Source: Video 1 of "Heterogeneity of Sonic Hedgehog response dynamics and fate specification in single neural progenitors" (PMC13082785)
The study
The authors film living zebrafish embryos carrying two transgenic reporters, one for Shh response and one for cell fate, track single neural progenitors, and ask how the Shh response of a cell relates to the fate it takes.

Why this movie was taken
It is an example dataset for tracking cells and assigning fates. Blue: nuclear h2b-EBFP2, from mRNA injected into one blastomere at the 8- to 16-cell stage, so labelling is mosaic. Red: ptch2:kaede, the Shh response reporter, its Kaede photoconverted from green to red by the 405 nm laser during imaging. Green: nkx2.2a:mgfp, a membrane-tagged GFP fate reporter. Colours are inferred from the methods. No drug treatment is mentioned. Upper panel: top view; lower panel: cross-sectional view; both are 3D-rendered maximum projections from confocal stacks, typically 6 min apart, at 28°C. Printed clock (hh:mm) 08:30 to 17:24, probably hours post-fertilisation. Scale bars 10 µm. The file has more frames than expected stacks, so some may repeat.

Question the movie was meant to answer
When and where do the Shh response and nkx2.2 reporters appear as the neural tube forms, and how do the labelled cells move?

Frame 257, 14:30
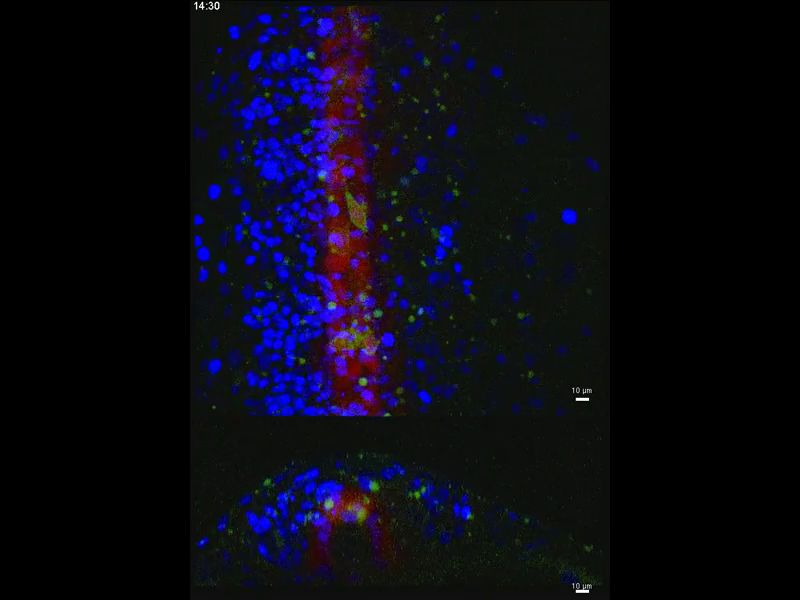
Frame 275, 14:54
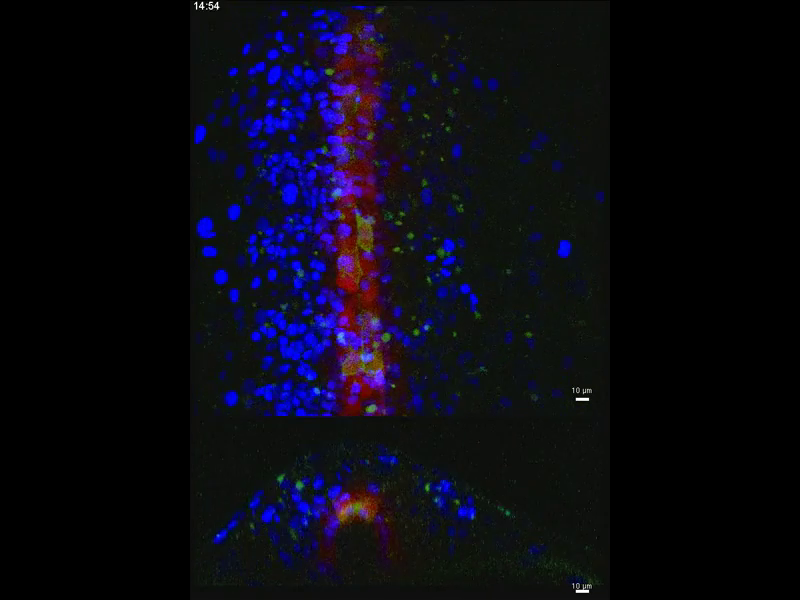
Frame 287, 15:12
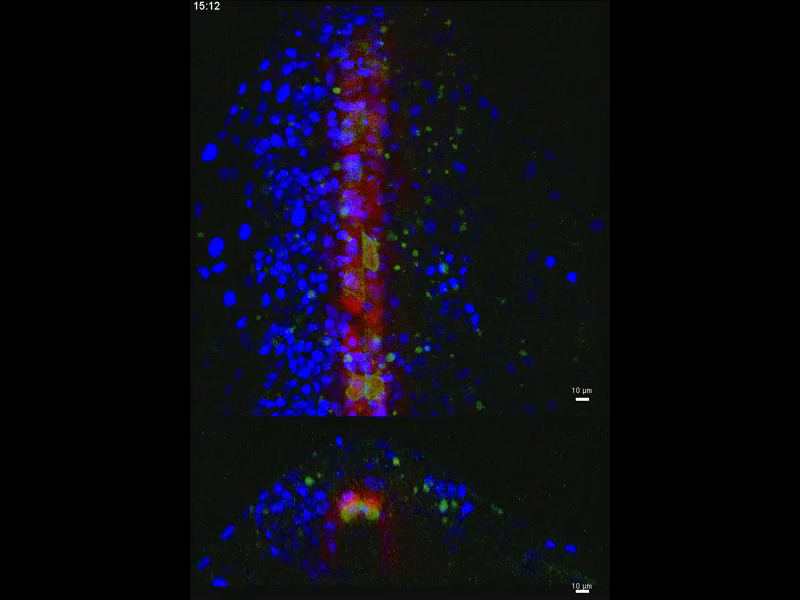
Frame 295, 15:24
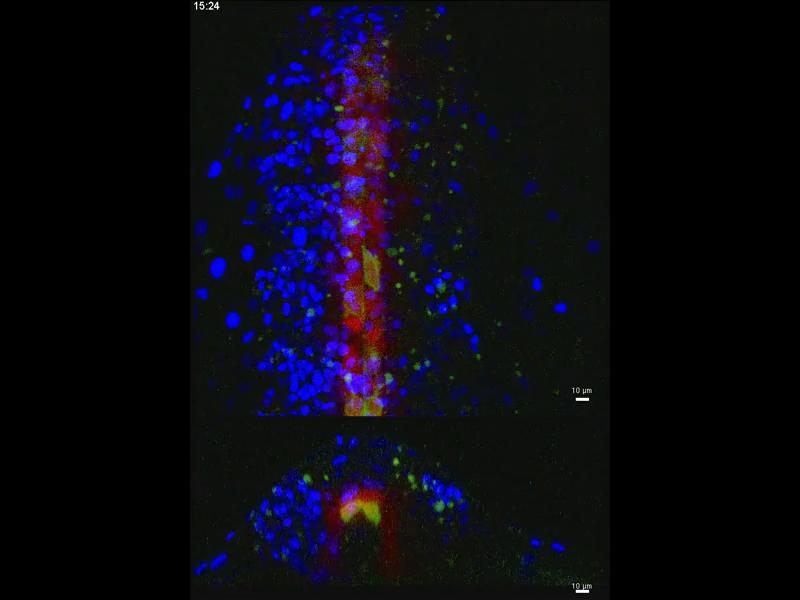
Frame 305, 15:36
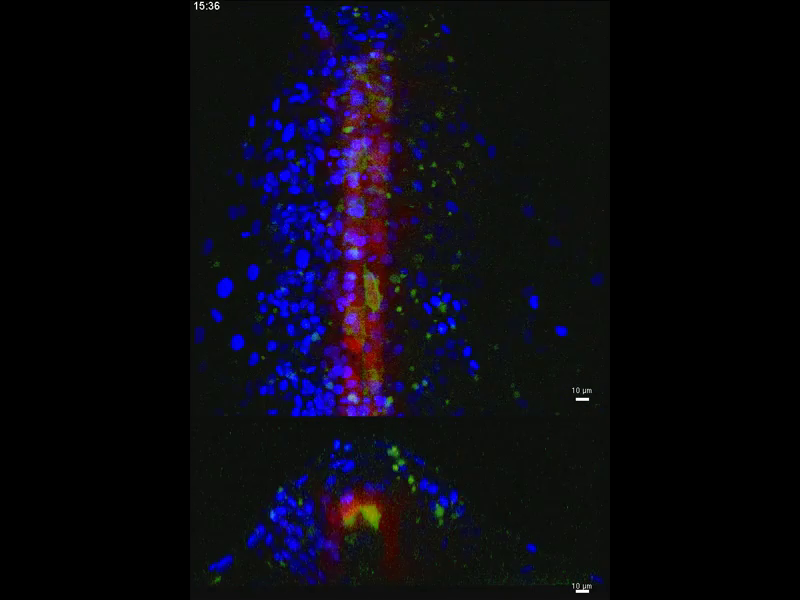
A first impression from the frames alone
Among the most Kaede-rich cells, some stay without detectable mGFP beside a dimmer-Kaede mGFP-positive cell. Seen: from 14:36 to 15:12, one or two cells immediately behind the spindle cell's partner are among the strongest Kaede signals in the band yet gain no convincing mGFP outline, while the spindle cell and its partner do. Inference: accumulated Shh response and the start of fate expression are uncoupled between neighbours at similar axial positions, through timing, competence or a different depth or tissue. It also argues against unconverted green Kaede as the source of mGFP outlines here.

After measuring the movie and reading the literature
Strongest Shh responder stays without fate reporter
In one zebrafish embryo forming its neural tube, the cell with the strongest accumulated Sonic hedgehog response signal showed no nkx2.2a fate reporter for about three hours, until it left the view, while two dimmer neighbours already glowed.

What could not be tested comes first: the fate of the key cell, its exact layer, and transgene variegation. All evidence is one embryo, and no other available movie carries this reporter.

As the neural plate narrows over the notochord, a medial band fills with Kaede, the accumulated Shh response signal. A few isolated cells show nkx2.2a membrane GFP before a broad wave. The first reader saw that cells beside an early GFP pair were Kaede-rich without GFP. That is correct: 3 of 3 brightest Kaede peaks at 15:12 have background green, and 2 of 2 mGFP comparison cells are dimmer in Kaede. The brightest, cell A, stays at the 99th-100th percentile from 13:36 to 16:00 with mean green 10-18 against 16-19 background, while the spindle cell has Kaede of 43-73 and green of 43-89. The order survives four colour corrections.

Depth was the main worry. The cross-section is a slab through the same volume near y 285-305. As the Kaede-rich cells cross it they lie in the arch above the dark notochord, with little green, while a right lobe is strongly green. They are probably neural-plate cells. Red is often a few pixels dorsal to green, so the same layer is not shown.

I then tested timing. Optical flow, checked on three hand-tracked cells, gives delays from Kaede threshold to GFP of about -0.3 h (spindle), 1.1 h (partner) and more than 3.1 h (A). Other sites that switched spread from -1.6 to 3.1 h (12 of 19 and 11 of 21 in two overlapping sets; debris may fake some early onsets). So no fixed delay fits, in line with the reader's idea of uncoupling. But this also counts against A being special: its open delay is only at the edge of the range, and it leaves the view before the wave is complete. Across the band Kaede and green are nearly uncorrelated, and at some times top-Kaede sites are as often green as the rest.

So uncoupling of reporter levels is seen; its cause (timing, identity, layer, competence or variegation) is untested. Unconverted Kaede is an unlikely source of the GFP outlines, since the richest Kaede cells show none.

The source paper makes the general point and plots it with olig2:gfp; its single nkx2.2 track shows Kaede well ahead of GFP. Huang 2012 describes discontinuous nkx2.2a in the lateral floor plate, but later and tied to lost Hedgehog response. What remains new is one nkx2.2a neighbour comparison: a further example of known heterogeneity, of modest interest.

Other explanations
These overlap, so they do not sum to 1.
1. Late switching after leaving view (45%). For: A's open lag is within reach of the longest observed lags; green-positive share of lower-Kaede sites rises from 0.29 at f287 to 0.70 at f381. Against: 7 of 19 and 10 of 21 sites never seen to switch, some followed longer than A (up to 4.3 h), but all are censored.
2. Different identity or slightly dorsal layer, such as pMN or another floor-plate column (45%). For: green often lies ventral to red in cross-section. Against: at f245-265 left and right centroids differ by about 1-6 px with both signs.
3. Variegated or stochastic transgene onset (35%). For: isolated mGFP cells precede the wave. Untested.
4. Display or rendering artefact, dorsal red hiding ventral green (10%). For: green in A and B falls below background in places. Against: the cross-section also shows little green; spindle and partner show both colours together.
5. Adaxial muscle or notochord (5%). Against: adaxial strips are separate and dimmer, notochord dark.
6. Unconverted green Kaede as the source of mGFP outlines (under 5%). Against: 3 of 3 brightest Kaede peaks have no green above background.

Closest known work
PMC13082785 (source, opened) is nearest: Shh response and fate are loosely coupled in single cells. Same principle; its statistics use other fate reporters. What is left as new is only this nkx2.2a neighbour comparison and the lag spread in one movie.
PMC3369957 (Huang 2012, opened, passages): the lateral floor plate is discontinuous, with lower nkx2.2a in KA'' cells at 18 hpf and siblings differing in Hh response. Differs: low nkx2.2a there goes with lost Hh response, later in development.
PMC4449290, PMC4510595 (abstracts only, not opened): Notch modulates Shh responsiveness, a possible mechanism.
PMC4396374 (abstract only, not opened): Gli adaptation in mouse, population level.

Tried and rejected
Adaxial or notochord origin: rejected from the cross-section. Green display leaking into red: order unchanged with four factors. Hidden mGFP under A: cross-section green of about 105 at A's column at f287-301 first suggested it; the partner is in the slab then and the cross panel is about 1.5-1.7 times brighter in green off the band too, while green is weak when A and B cross. General inverse Kaede/mGFP relation: rejected, correlation near zero. A as an outlier in lag: not supported, its lag is at the edge of the observed range. Slab thickness could not be fixed.

